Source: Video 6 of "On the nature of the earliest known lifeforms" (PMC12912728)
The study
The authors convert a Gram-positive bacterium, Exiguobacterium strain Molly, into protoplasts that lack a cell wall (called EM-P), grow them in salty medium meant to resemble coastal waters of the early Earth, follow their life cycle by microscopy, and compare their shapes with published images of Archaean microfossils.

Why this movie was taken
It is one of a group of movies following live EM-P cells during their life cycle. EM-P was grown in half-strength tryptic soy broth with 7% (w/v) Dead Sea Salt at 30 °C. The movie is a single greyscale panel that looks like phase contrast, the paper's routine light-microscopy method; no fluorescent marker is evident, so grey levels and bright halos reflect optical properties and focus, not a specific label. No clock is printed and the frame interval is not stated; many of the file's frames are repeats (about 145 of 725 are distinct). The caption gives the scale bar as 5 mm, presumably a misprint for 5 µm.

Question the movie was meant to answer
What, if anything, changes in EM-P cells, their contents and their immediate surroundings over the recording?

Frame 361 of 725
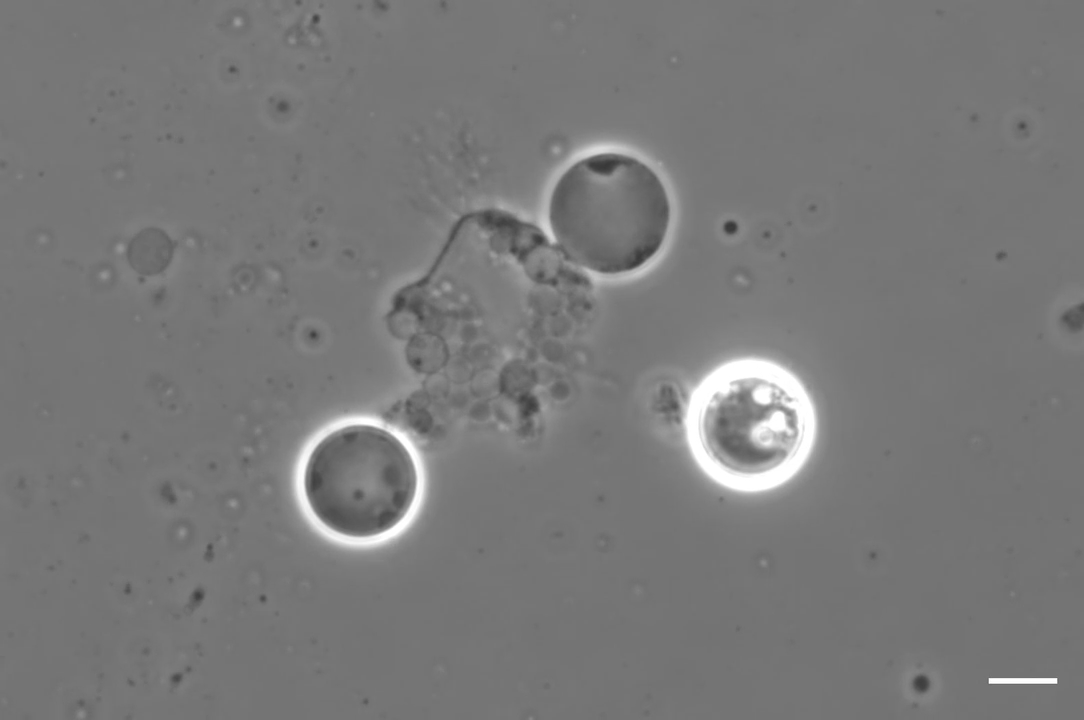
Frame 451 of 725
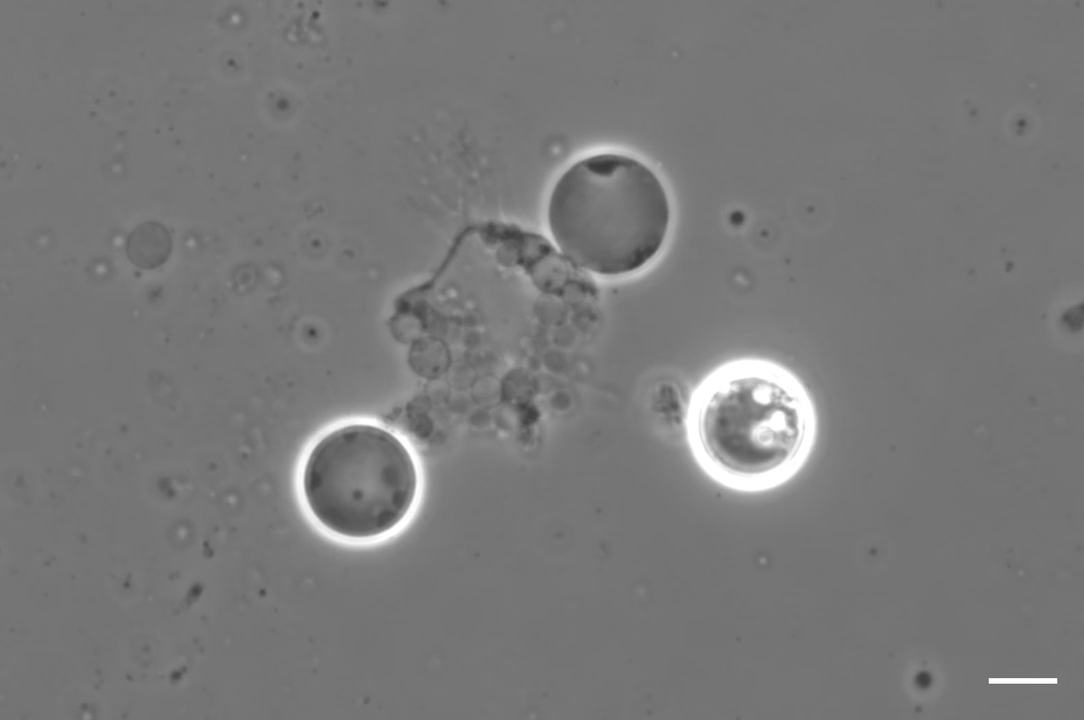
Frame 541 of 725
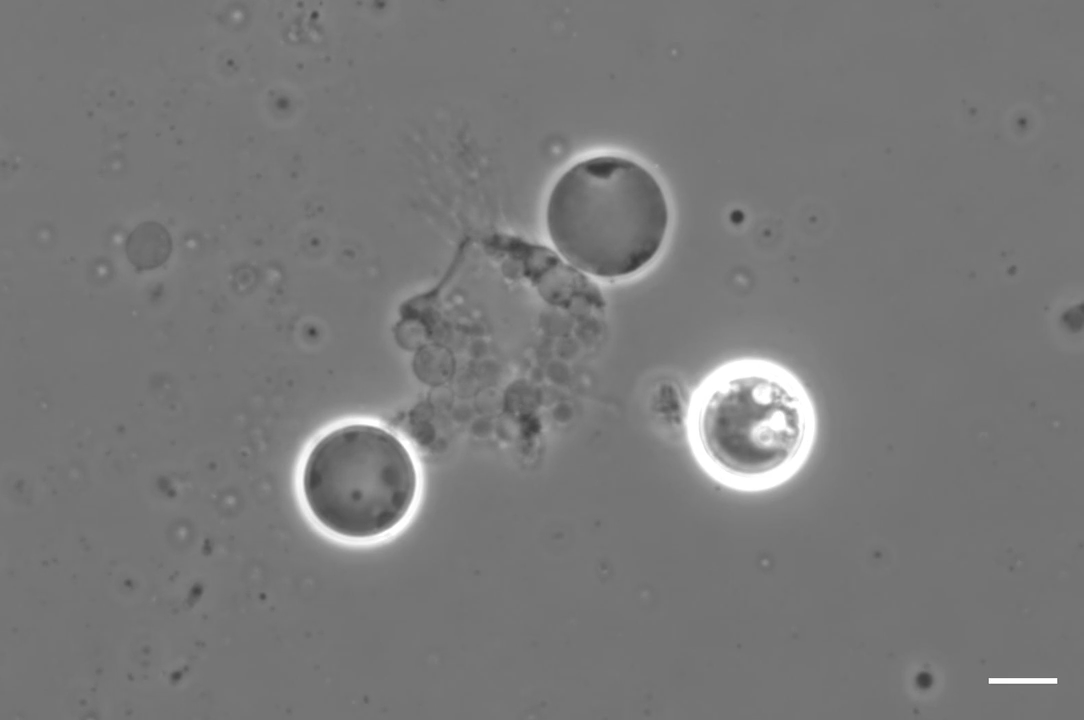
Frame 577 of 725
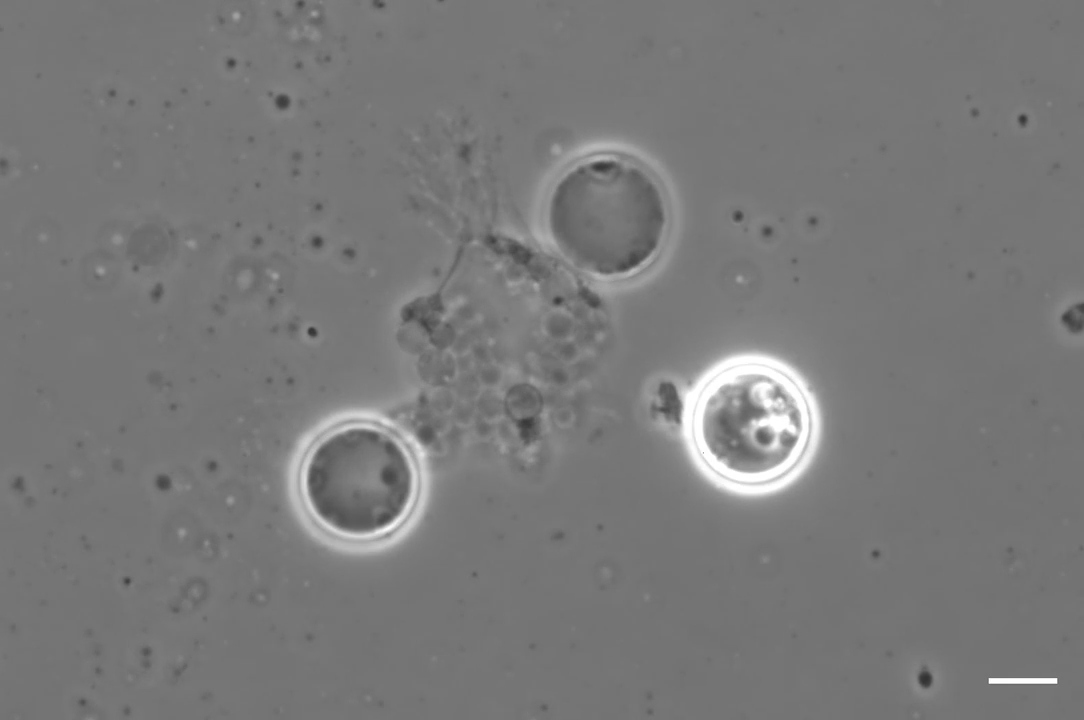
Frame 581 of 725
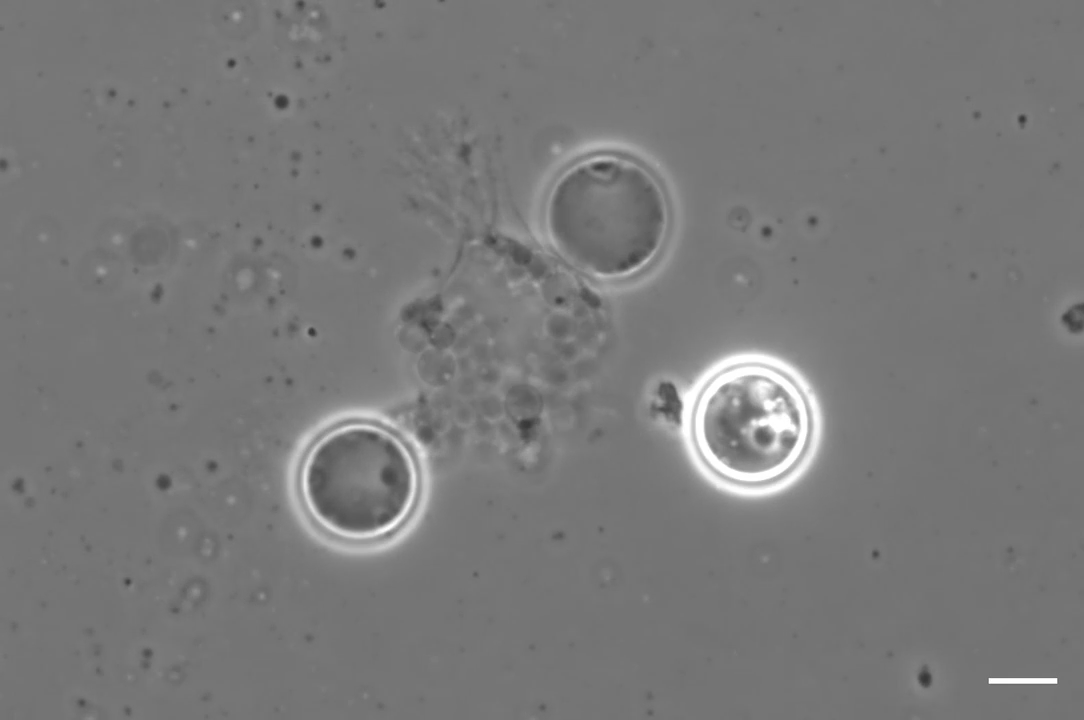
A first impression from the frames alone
Loose particles stop drifting while the opened cell keeps moving at its earlier pace. Seen: three widely separated free bodies drift opposite to the remnant from frame 1. By my reading of the sheets, they all nearly stop between about frames 390 and 450, well before the refocus. The dark particle moves a little over 2 µm up to about frame 412, then only a few tenths of a micron by 577. The crown keeps advancing about 1 µm per 90 frames throughout. The earlier notes report the opposite drift but not that it stops. Inference: if one recirculating or depth-dependent flow drove both, the remnant should slow as the particles stop. Its steady pace points instead to a separate drive, such as a pull through attached strands, membrane spreading on glass, or a flow confined to its own depth. The pace also does not decay, so simple elastic recoil after rupture is unlikely.

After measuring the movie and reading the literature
Debris stops drifting; burst cell keeps moving
In one field, loose debris beside a burst bacterial protoplast stops drifting while the burst cell carries on, but all five specks ahead of it that could be followed through the stop also kept going its way, so a local current may be carrying it; what drives it was not tested.

What drives the burst cell was not tested: no beads, depth scan, sealed chamber or second field was available. All measured evidence comes from one lysing cell; Videos 5, 7 and 8 show the same field.

The cell has opened, and its bag of vesicles creeps down while side debris creeps up. The claim was that the debris stops while the remnant carries on unchanged, implying a separate drive.

The halt is real. Eighty-one of 119 side specks drifted at about -7 px per 90 frames, falling to -2.1 at frames 431-451 and 0.0 at 471-511; changepoints cluster at 426 (IQR 406-441). They still jitter (0.65 px against 0.19 px for immobile specks), and anchored objects and focus stay put. It is not perfectly clean: 17% still moved up in 471-511, and a median drift of -2.0 returned in 511-541.

The steady pace is not right. The remnant slowed from 13.9 to 8.7, then ran at 10.5. A pulse at about 451-467 moved remnant, touching cell and side specks together.

Ahead of the remnant other specks also move down. Five of five that could be measured on both sides of the halt continued, at 7.6-17.6. They were picked because they moved down; most unselected detections in that band are nearly still, and some lag the remnant. Whether they share its depth is unknown: one sharpens on refocus and one does not.

Video 8 adds the best support. In frames 1-96 the remnant (-29) and free specks (right side median -17.7) move up together, then both slow. Late in that movie, left specks rest while the remnant still moves, as in Video 7.

A non-uniform, changing slide current is therefore the likeliest reading (about 60%). A force on the remnant that drags fluid along remains possible (about 23%). Against my reading: remnant and side specks are uncorrelated, speck s597 did not respond to the halt, and a far-right speck also sank among rising neighbours. Seen: halt, co-moving specks, pulse, shared upward motion. Inferred: that flow carries the remnant, and where the flow comes from. One uniform flow is excluded, so the first reader was right that debris and remnant are not driven alike.

The source text and the figures opened report lysis and strings but no flow or tracking; Appendix figs 7-12, 30 and 44 were not opened. Flow-drawn tethers are known in neutrophils. What remains is a caution about one string in one field. Micron speeds are uncertain because the bars disagree about 1.4-fold.

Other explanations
1. A force on the remnant itself (strand, gel swelling, spreading on glass) that drags a lane of fluid with it: about 23%. For: specks ahead could be displaced fluid; side upflow could be return flow. Against: upflow stops while the remnant moves on; one speck ahead outruns it (84 against about 70-73 px); Video 8 early reversal is shared by free specks. Not excluded.
2. Specks ahead are joined to the remnant by unseen strands or DNA: about 9%. For: a thread trails behind it. Against: speeds differ among specks.
3. Elastic recoil: about 3%. For: speed fell about 37% by 391-437. Against: it then rose to 10.5.
4. Flow layers at different depths: partly possible, cannot tell. Lane speck s597 sharpens on refocus like side specks R3, BR and L134, but s603 does not, and other side specks blur.
5. Sticking one by one, stage drift, refocus or display artefact as the main cause of the halt: about 1%.

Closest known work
PMC4928115 (opened at search terms), nearest mechanism: neutrophils under imposed flow draw load-bearing membrane tethers from an anchor. Same: a body in flow trailing a membrane tether. Differs: imposed flow and known force, mammalian cells.
PMC10963365 (opened at search terms), nearest system, overlapping first author: EM-P lysis and debris; fewer filaments and less debris on a shaker; the passages found do not analyse flow or tracers.
PMC12912728 (source): same movies; lysis and strings, not drift.
PMC4834629 (abstract only): explosive bacterial lysis.
Left as new: only the measurement, in this one field, that side debris halts while remnant and lane specks go on. Searches 30, 35, 36 found no match, but were few.

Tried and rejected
Stage drift, refocus and wholesale sticking tested and rejected. Remnant-side coupling: none, step r 0.09 (-0.06 without the pulse), slow r -0.03. Speed-up of the remnant when side drift stops (8.7 to 10.5) not matched by s597, so left open. Clean depth separation not supported, not excluded. Edge specks behave otherwise: m (616,665) went -5.3 then +5.5; n (884,454) still moved up at -5.8 after the halt. Video 5 has a jump at frames 206-211; only later frames used. Video 7 neighbour rates dropped as contaminated by the remnant.

